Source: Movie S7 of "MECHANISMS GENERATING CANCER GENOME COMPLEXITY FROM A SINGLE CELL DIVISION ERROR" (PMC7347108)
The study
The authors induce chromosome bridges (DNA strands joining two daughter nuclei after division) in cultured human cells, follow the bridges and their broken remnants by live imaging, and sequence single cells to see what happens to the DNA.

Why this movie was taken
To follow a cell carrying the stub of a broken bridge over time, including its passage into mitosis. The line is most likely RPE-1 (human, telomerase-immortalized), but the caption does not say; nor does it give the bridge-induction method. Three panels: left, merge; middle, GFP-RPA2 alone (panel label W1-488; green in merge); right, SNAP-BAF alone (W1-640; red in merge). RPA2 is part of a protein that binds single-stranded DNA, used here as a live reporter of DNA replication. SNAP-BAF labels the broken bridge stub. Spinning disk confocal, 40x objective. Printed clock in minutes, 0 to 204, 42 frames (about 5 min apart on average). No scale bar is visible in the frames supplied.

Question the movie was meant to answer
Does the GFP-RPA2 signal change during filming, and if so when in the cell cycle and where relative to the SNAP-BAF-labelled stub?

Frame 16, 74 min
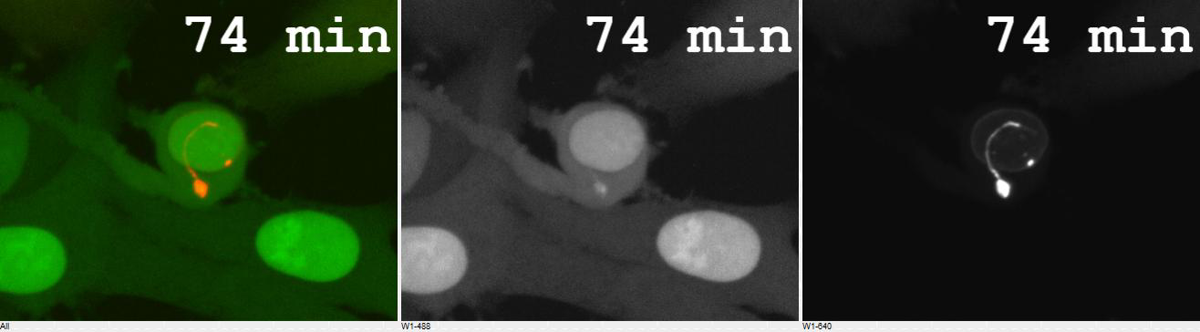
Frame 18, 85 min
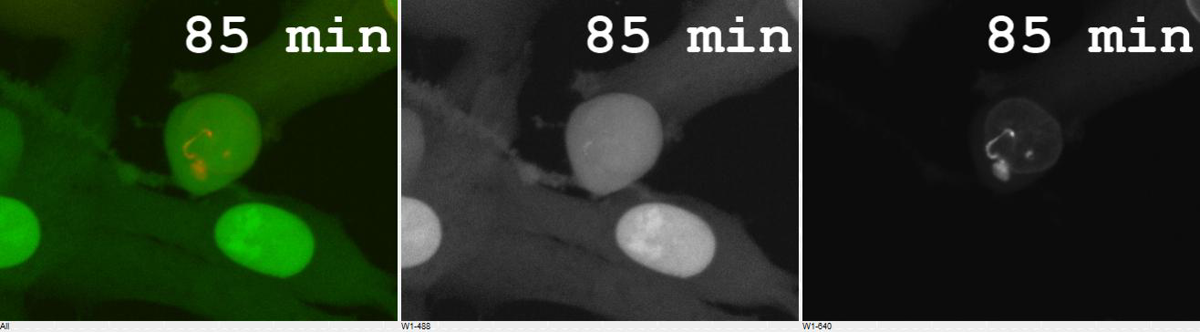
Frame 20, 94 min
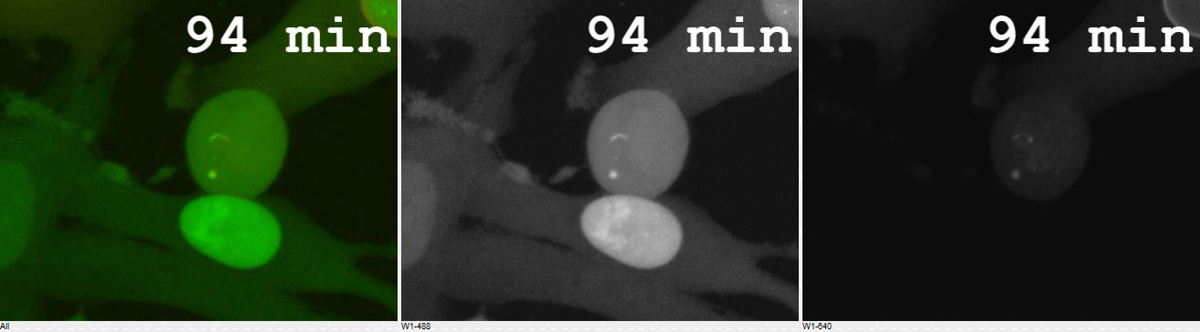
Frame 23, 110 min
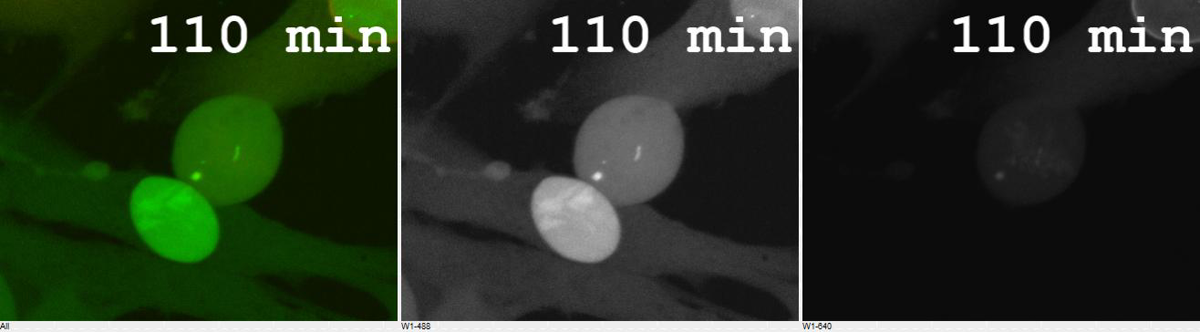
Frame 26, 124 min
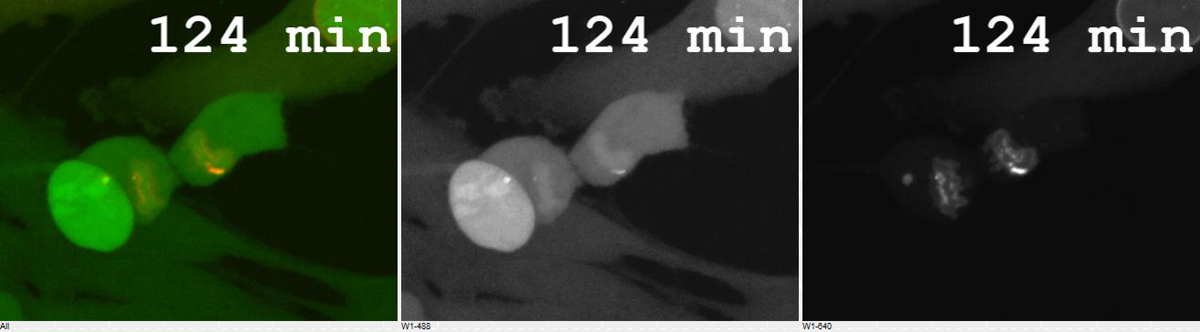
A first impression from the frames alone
Stub DNA abruptly becomes RPA2-rich after mitotic entry, and keeps gaining RPA2 for about 25 min. Seen: GFP-RPA2 marks no part of the thread in interphase. A streak appears at 85 min as the nuclear barrier fails, an arc and a focus are clear by 89-94 min, and the focus is larger and brighter by 110 min. The main chromosomes show no comparable foci. Known: RPA binds single-stranded DNA, and under-replicated DNA can be copied in mitosis. Inference: a soluble pool should mix within minutes, so the slow gain favours progressive exposure of single-stranded DNA, by a mitotic burst of replication or by resection. A mitosis-triggered second round of damage on an old bridge would help explain how one bridge leads to repeated rearrangement.

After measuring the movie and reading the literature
Broken bridge DNA gains RPA2 in mitosis
In one filmed cell, the leftover DNA of a broken bridge, but not the other chromosomes, gained a protein that coats single-stranded DNA once the cell began to divide; the source paper already shows this very cell and reports the result.

What this movie cannot test comes first: it has no EdU, no inhibitor and only one stub-bearing cell, so it shows RPA2 binding and not its cause.

The first reader's main sight is real in 1 of 1 stub cell. In interphase the stub is a BAF-bright thread ending in a bulb. At 85 min the nucleus disperses and GFP-RPA2 appears on the stub as a streak, then as an arc and a focus. The focus grows 3.6-fold in trimmed signal from 89 to 114 min (2.2-fold untrimmed, with a small dip at the end) while the cytoplasm stays constant. GFP is unclipped in frames 18-23. Chromosome areas show no foci above cell background, nor does a neighbour dividing at 174-190 min.

Three details go against the wording. The bulb carried GFP from the first frame, gained more before mitosis, lost it at nuclear disassembly and then refilled. The thread has a weak excess before mitosis in all 13 measurable frames, 2-7 units against about 46 in mitosis. And the slow gain belongs to the focus only: the arc reaches 80% of its final value by 94 min, with time constants of about 4 and 18 min. In Movie S8 one micronucleus fills about 80% in 2-4 min. A slow rise therefore does not exclude simple access to the pool for most of the DNA seen here. For the focus, progressive exposure of single-stranded DNA is reasonable, but slow unwrapping of a dense bulb is a live alternative. Focus drift is less likely, since its BAF peak was nearly flat from 94 to 114 min.

In the source, this is the stated result. Movie S7's caption names it, and Fig. S13A prints this cell with both pieces marked. Fig. 6 plots RPA and gamma-H2AX in G2 and mitosis and shows EdU on a mitotic stub with a no-bridge control. Fig. S11 shows weak interphase EdU in stubs with a detection control. One caution: mitotic bridges were segmented by their RPA stain, so EdU is the stronger evidence. The text proposes access to nuclear factors plus mitotic CDK activity and extends it to micronuclei. The first reader's main proposed test, EdU on mitotic stubs, was thus already done; I saw no inhibitor test of the mitotic burst.

What is left is minor: unequal kinetics of arc and bulb, and lasting RPA2 on the bulb after division. Inherited RPA-marked lesions are known elsewhere. I score the finding as real, explained and already reported.

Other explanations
1. Sudden access of RPA to single-stranded DNA that already existed (pool release). For: onset at nuclear disassembly; arc 80% complete by 94 min; S8 micronucleus reaches 80,788 of about 100,000 units by the second frame after foci appear; GFP on bulb before mitosis. Against: focus keeps rising, tau about 18 min; EdU in the paper. Likely contributes; about 20% as sole cause.
2. Slow loss of wrapping (membrane or BAF) around the compact bulb. For: GFP-enriched, BAF-dense body before mitosis; BAF sum at the focus falls 4377 to 1747 over the same minutes. Against: its retained GFP was already lost at 85 min, so it was open. About 25% for the slow component.
3. Resection by nucleases. The movie cannot separate it from replication; the authors list endonuclease and fork cleavage as possible causes of the damage. About 25% as a contributor.
4. Compaction or movement in z. For: arc shortens, cell rounds, stacks cover 7 slices at 1 um. Against: trimmed sum rises 3.6-fold, area 68 to 98 pixels, and BAF peak at the focus stays 67-80 from 94 to 114 min while GFP peak rises 87 to 149. About 10-15%.
5. Bleed-through, saturation or a brightness change: rejected. Focus GFP rises while BAF falls, cytoplasm is flat, GFP unsaturated in frames 18-23.

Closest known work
Nearest: PMC7347108 (source; opened): same cell, same claim, plus EdU, gamma-H2AX and fixed-cell plots. Left over: only the single-cell time course (slow focus, fast arc, bulb already GFP-positive).
PMC8219667, RPA shields inherited DNA lesions (opened in passages): RPA-marked lesions pass asymmetrically to daughters and persist in G1; same idea for persistence, but endogenous or drug-induced lesions, particularly telomeric, not bridge stubs.
PMC10307639, mitotic clustering of pulverized micronuclear chromosomes (opened in passages): fragments go together to one daughter through CIP2A-TOPBP1; no RPA time course in what I read.
PMC10937182, review of broken chromosomes in mitosis (opened in passages): resection, RPA and mitotic DNA synthesis.
PMC6773462 and PMC6464043, TRAIP and mitotic replisome disassembly (openings only).

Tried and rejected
Saturation, frame repeats and brightness jumps checked: none explain the rise. First S8 focus sum jumped because an area limit dropped merged foci; redone with a fixed threshold, whose values fall from about 100,000 to 35,000-83,000 between 64 and 82 min and are unusable after 82 min as nuclei refill. A first S8 and fit script gave no output. First interphase thread measure was invalid, its mask included the clock text; replaced by a check, which gives a weak positive signal. Focus values in frames 25-31 rejected for overlap with a neighbour nucleus. Searches for a later kinetic study of stub RPA2 found none in open titles and abstracts.

